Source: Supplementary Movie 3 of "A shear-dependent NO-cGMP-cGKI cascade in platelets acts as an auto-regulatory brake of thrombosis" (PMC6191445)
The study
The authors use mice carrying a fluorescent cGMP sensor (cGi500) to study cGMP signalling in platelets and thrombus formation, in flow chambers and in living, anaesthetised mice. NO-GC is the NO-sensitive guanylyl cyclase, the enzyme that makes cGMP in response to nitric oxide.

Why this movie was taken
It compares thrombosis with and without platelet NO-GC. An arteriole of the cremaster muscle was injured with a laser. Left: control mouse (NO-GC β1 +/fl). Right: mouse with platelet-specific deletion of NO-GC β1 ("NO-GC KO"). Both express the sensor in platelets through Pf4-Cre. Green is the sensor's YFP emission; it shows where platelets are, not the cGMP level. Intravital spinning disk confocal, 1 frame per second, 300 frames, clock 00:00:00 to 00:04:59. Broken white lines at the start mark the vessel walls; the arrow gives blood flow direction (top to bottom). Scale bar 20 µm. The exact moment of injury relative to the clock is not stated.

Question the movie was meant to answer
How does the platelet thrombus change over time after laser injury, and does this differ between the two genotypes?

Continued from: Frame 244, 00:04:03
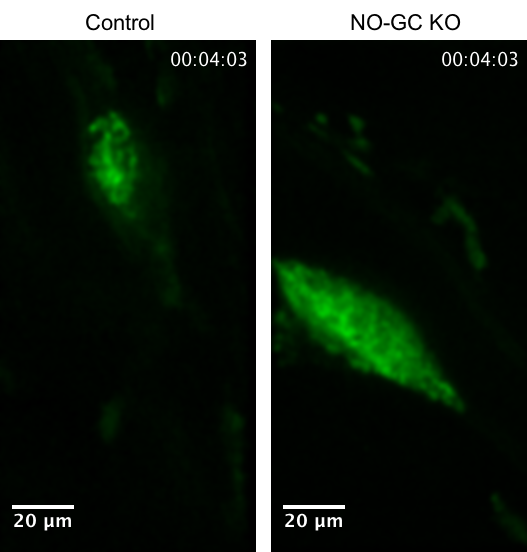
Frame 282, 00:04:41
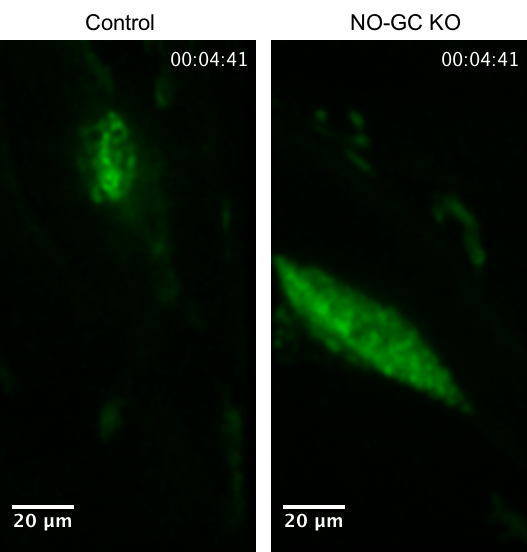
The control thrombus still captures platelets more than four minutes in but cannot keep them, while the knockout holds nearly all of its remaining mass. In the control, platelets build a clumped downstream lobe about 13 µm long by 4:09. It broadens by 4:16, with more platelets on the luminal flank; at 4:19 a gap opens between it and the core, and by 4:22 it is gone, so it was probably torn away rather than absorbed. A lobe on the luminal flank then persists, reshapes and tapers by 4:35, with a speck just beyond its tip, probably a shed clump, and by 4:41 only the roughly 30 µm core remains. The core's mesh and pores stay in place, so drag probably strips weakly bonded platelets, new or slid in from out of plane, off a stable scaffold. "Settled" therefore understated the control's turnover.

In the knockout, the luminal flank draws in about 2 µm and the tail shortens and regrows, suggesting slow compaction or slight shedding. This favours shell retention as a lasting genotype difference, consistent with a missing cGMP brake, though shear may differ.

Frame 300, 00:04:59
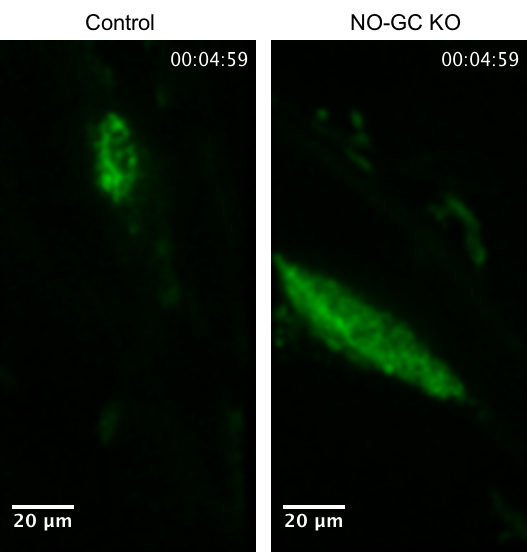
Both thrombi end the recording still shedding outer platelets, but from scaffolds of very different size. In the control, platelets on the luminal flank protrude at 4:47–4:50 and are gone by 4:53, narrowing the core from about 18 to 14 µm while its length and pores persist. A faint haze downstream at 4:47 clears by 4:50; because the core dims and a tissue cell outside the wall brightens then, it may be out-of-plane platelets glimpsed through a focus shift. A speck beyond the tip at 4:59 is probably a small clump.

In the knockout, platelets draw into a longer tail by 4:56, then roughly 10 µm of it is gone by 4:59, probably torn off by drag. The flow-facing edge holds.

The knockout thus retains a deposit over 70 µm long against about 29 µm. In this pair, initial capture looked similar and later build-up and retention differed, as expected if NO-GC-derived cGMP restrains both, though one vessel per genotype cannot prove it.

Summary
When laser injury overrides endothelial restraint, platelets arrest, activate and recruit others, while flow strips away weakly bonded cells. Both arterioles were open at 0:00, and platelets first arrested at about 10 s. By 0:56 both thrombi were large: the control open and ragged, the knockout denser. Up to about 1:32 the control reached almost as far across its lumen, at least 36 of 42 µm, and its footprint stayed close to the knockout's. The control then lost much of its outer shell from about 1:33. The knockout kept building to about 2:08, and at 1:57 left only about 4 µm of free lumen beside its widest part in this plane. That narrowing probably raised local shear and helped drag shell platelets downstream.

Both masses then shrank around a persistent core as platelets slid to the lee and broke off. Between 2:27 and 4:59 the knockout's width falls from roughly 32 to 19 µm, although focus may contribute. Missing NO-GC would remove cGMP's brake on calcium release, secretion and integrin activation, which could explain the larger build-up. This recording does not report cGMP; the paper's companion ratio recording of what appear to be the same two thrombi shows a higher cGMP signal in the control throughout, though dim edges can bias a ratio.

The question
Partly answered. Both thrombi grow, peak and shrink. They start together (0:10–0:12), so initial capture shows no clear genotype difference. The control footprint peaks around 1:22–1:33, at roughly 1,500–1,800 µm², and ends about 29 µm long and 14 µm wide; the knockout peaks later, around 2:08, at about 2,500 µm², and remains over 70 µm long. Frames 0:56, 1:32, 2:08, 2:27 and 4:59 show this. The clearest differences are denser and longer accumulation in the knockout and earlier shell loss in the control. After 2:27 both footprints fall by about half, so a late retention advantage is uncertain. One vessel per genotype, one optical plane, masses partly cut by the field edge, and unknown injury size and shear prevent a firm conclusion.

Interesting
In the knockout, a downstream deposit moved roughly 10 µm toward the main mass, against flow, between 0:31 and 0:56. Platelet actomyosin contraction is likely, wall contraction possible; I am moderately sure. Myosin inhibition (blebbistatin) with a separate wall label would distinguish them.

The knockout also lost platelets early: a clump near the opposite wall crept about 15 µm downstream and was gone at 0:23, and a far deposit vanished at 0:36. In both mice, shell platelets slid over a steadier core and repeatedly formed and lost downstream tails. Bond strength may therefore be graded from core to shell. I am fairly sure of the movement, less of shedding versus focus loss. Fast volumetric imaging with P-selectin and fibrin labels, plus P2Y12 blockade, would test it.

Branched cells outside the knockout vessel carried the sensor before any thrombus formed. They are probably perivascular macrophages: Pf4-Cre is also active in resident macrophages of other tissues (PMC5526434), so it may delete NO-GC beyond platelets. I am sure they carry signal, moderately sure of identity. Macrophage staining and platelet transfer would test identity and contribution. Small deposits that appeared outside the injured wall and lasted to 4:59 may be leaked platelets; CD41 and endothelial labelling would show.

